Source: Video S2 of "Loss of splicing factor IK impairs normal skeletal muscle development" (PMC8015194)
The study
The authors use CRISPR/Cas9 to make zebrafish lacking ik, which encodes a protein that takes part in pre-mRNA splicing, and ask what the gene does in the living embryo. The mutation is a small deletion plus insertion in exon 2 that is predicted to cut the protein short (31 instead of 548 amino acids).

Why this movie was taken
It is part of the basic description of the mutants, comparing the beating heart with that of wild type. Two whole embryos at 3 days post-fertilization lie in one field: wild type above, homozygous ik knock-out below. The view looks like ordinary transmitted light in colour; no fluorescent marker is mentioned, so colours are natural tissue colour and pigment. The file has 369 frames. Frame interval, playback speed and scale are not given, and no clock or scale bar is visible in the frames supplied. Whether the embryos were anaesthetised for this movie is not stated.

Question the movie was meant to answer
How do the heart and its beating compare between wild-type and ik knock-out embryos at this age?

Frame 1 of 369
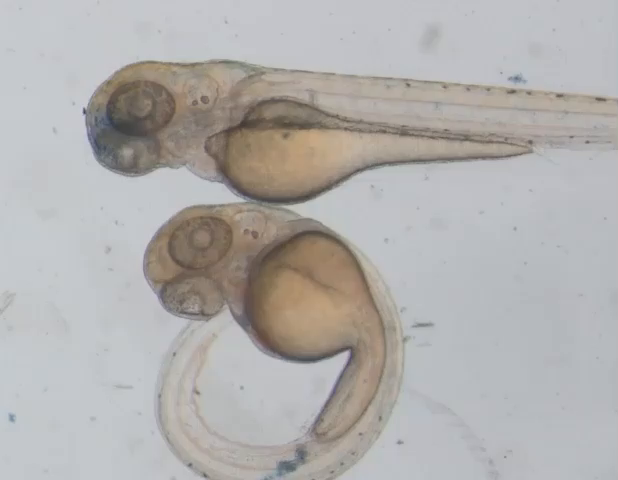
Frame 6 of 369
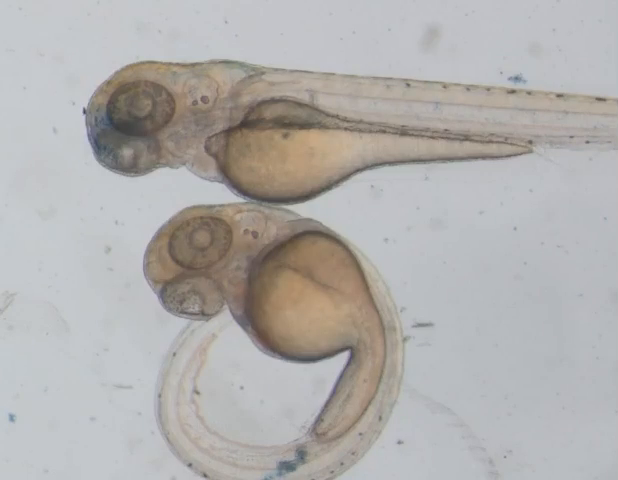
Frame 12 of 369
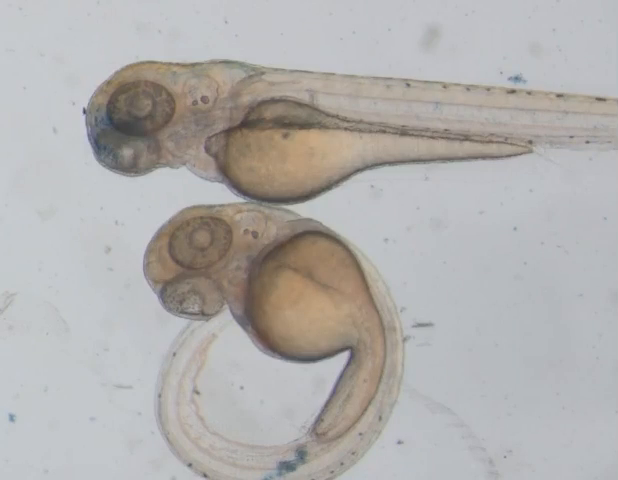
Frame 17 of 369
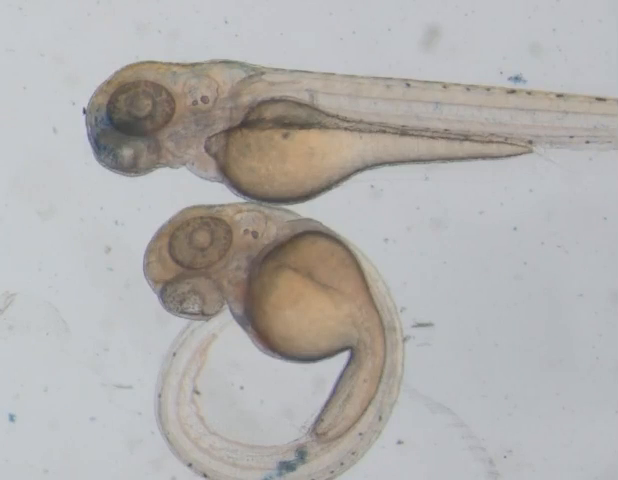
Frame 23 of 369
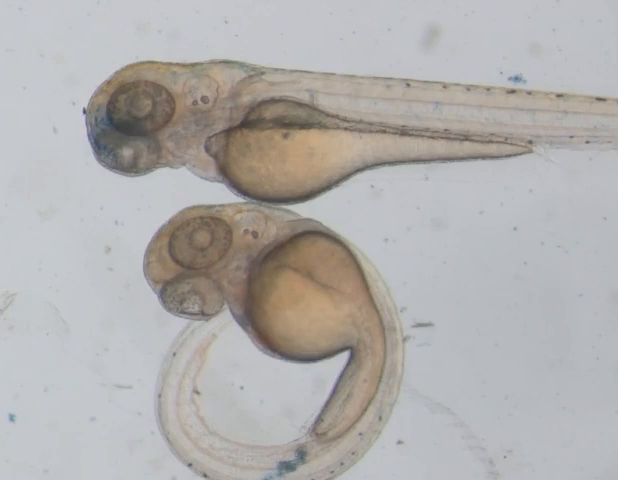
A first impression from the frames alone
Slow but regular knock-out heart with its two parts still alternating. Notes: the knock-out beats about once per 14.5 frames against 11.9 in the wild type (ratio about 0.82), with no pause found, and its two reddish parts fill about half a beat apart. Regular slowing with both parts still alternating points to slower pacing more than to block between chambers. Misspliced transcripts for channels or metabolic enzymes in pacemaker cells are one possible cause; general delay is another. Only one embryo per genotype is shown.

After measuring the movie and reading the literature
Mutant heart beats slower but stays coordinated
In zebrafish embryos lacking the splicing factor IK, the heart beats about one fifth slower than in its normal neighbour, yet no beat is missing and its two moving parts still take turns; the paper already states the slowing, although its own earlier movie shows it a day sooner than its text says, in a single pair.

The missing tests come first: nothing here records electrical activity, paces the heart or compares staged siblings, so the cause of the slow beat is untested. What can be asked is whether the slow heart is orderly.

It is. Wild type and knock-out share one field and one clock. The wild-type heart cycles every 11.80 frames and the knock-out every 14.37, a rate ratio of 0.82, steady through the clip. Knock-out intervals are 14.5 +/- 0.65 frames, none above 16. Two broad patches of the knock-out heart move in opposition, and each beat of one is matched by one beat of the other, 24 of 24; wild type gives 30 of 30. Yolk and head do not pulsate comparably.

Slowing repeats in both other movies: 0.77 in one knock-out pair at two days and 0.86 in one morphant pair, without long pauses. One-to-one beating repeats in the two-day knock-out, 47 of 47. So slow rate is seen in 3 of 3 pairs and one-to-one beating in 2 of 2 knock-out hearts tested.

Some results do not fit a clean story. The knock-out pulsates less (6.4 against 8.4 grey levels). The two-day knock-out has three areas of differing phase and a small second patch. The lag between parts may be longer in frames (7.6 against 5.4 by one reading), so a longer conduction delay is not excluded. Whole-embryo mRNA for tnnt2e and tnni3k is reduced, which leaves room for weak muscle or altered conduction.

The interpretation is therefore partly supported. Dropped ventricular beats are very unlikely; a pacemaker origin is only inferred. This mutant has a small head, curled body and early death, so a sick or delayed embryo explains slow regular beating at least as well. I give that 60% and an intrinsic pacemaker fault 20%.

The slowing is in the source paper, which prints 24 against 31 beats per 15 s from this movie; I count 25 and 31. The figures opened plot no heart rate. The text dates slowing from three days, while its two-day movie already shows it, in one pair.

The nearest independent case is schneckentempo: slow, regular, sequential beats from loss of DLST, with the pacemaker cause proven by calcium imaging and pacing. What remains new here is small: a measured one-to-one rhythm and a possible earlier onset. The cited earlier ik morphant heart study was not found, and could remove even that. The deciding experiment is heart rate in stage-matched siblings from 30 hours, then atrial calcium imaging with pacing and heart-only ik rescue.

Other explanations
1. Intrinsic pacemaker fault by missplicing, about 20%. For: schneckentempo shows the same pattern and is a pacemaker defect. Against: no electrical data; the RNA-seq classes displayed name no channel or metabolic class.
2. Conduction disorder. Dropped ventricular beats, below 3%: 24/24 and 47/47 one-to-one. A longer delay without dropped beats, or regular exit block at the pacemaker, cannot be tested. For it: tnni3k mRNA falls to roughly 0.4 of wild type in whole embryos; that this kinase is linked to conduction disease in humans is recalled, not checked here.
3. Weak muscle or oedema lowers rate secondarily, about 10%, overlapping the general cause. For: smaller pulsation, weak oedema and an earlier morphant report of contractile dysfunction, lower tnnt2e, tnni3k, acta1a in whole embryos. Against: amplitude depends on view, depth and pigment.
4. Chance difference between embryos, about 5%. Against: 3 of 3 pairs agree in direction and the authors score slowed heartbeat as a trait, 39/164 embryos, fully linked to genotype. For: each ratio is still one embryo against one.
5. Sampling artefact, about 2%. Main and S1 have 8-14 frames per beat; S3 has about 4 and its ratio is the least secure.
6. Anaesthesia or temperature: shared within each pair, but different sensitivity is not excluded; not stated for these movies.

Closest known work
PMC8015194 (opened): same animals; reports the slowing in this very movie. Left over: regularity, one-to-one beating, and slowing already at 2 dpf in S1.
PMC4335124 (opened), nearest independent paper: zebrafish schneckentempo (dlst) has a regular, sequential, slow beat, 81 vs 143 per minute at 72 hpf, with normal conduction and slow atrial initiation, shown by calcium imaging and pacing. Same pattern; different gene, stronger slowing, cause proven. 
PMC9501576 (opened passages): zrsr2 splicing-factor mutant zebrafish, small head, cardiac oedema, death by 8 dpf; no heart-rate result in passages read.
PMC5669493 (abstract only): gper mutants with reduced basal heart rate.
The earlier ik morphant heart study (reference 33) is cited in PMC8015194 but was not found and not read; it may already contain heart rates.
What is left as new is small: a quantified one-to-one rhythm and a possible earlier onset.

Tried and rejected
Duplicate or spliced frames: none found; key-frame jumps about every 30 frames noted. Half-frequency component as a sign of alternate or dropped beats: 4.7 against 36 in knock-out, 5.9 against 51 in wild type, so slightly larger in proportion in the knock-out (0.13 vs 0.12) but not meaningful. Non-cardiac controls: no comparable pulsation. One moving edge mimicking two parts: unlikely in the main movie, where both patches are broad; less certain in S1, where the second knock-out patch has only 47 pixels. Redness signal: opposed zones, but weak in the upper knock-out part. Chamber timing in S3: not resolvable. A first script stopped before the knock-out fold and was rerun. Beats per minute: no verified frame rate, so ratios only.

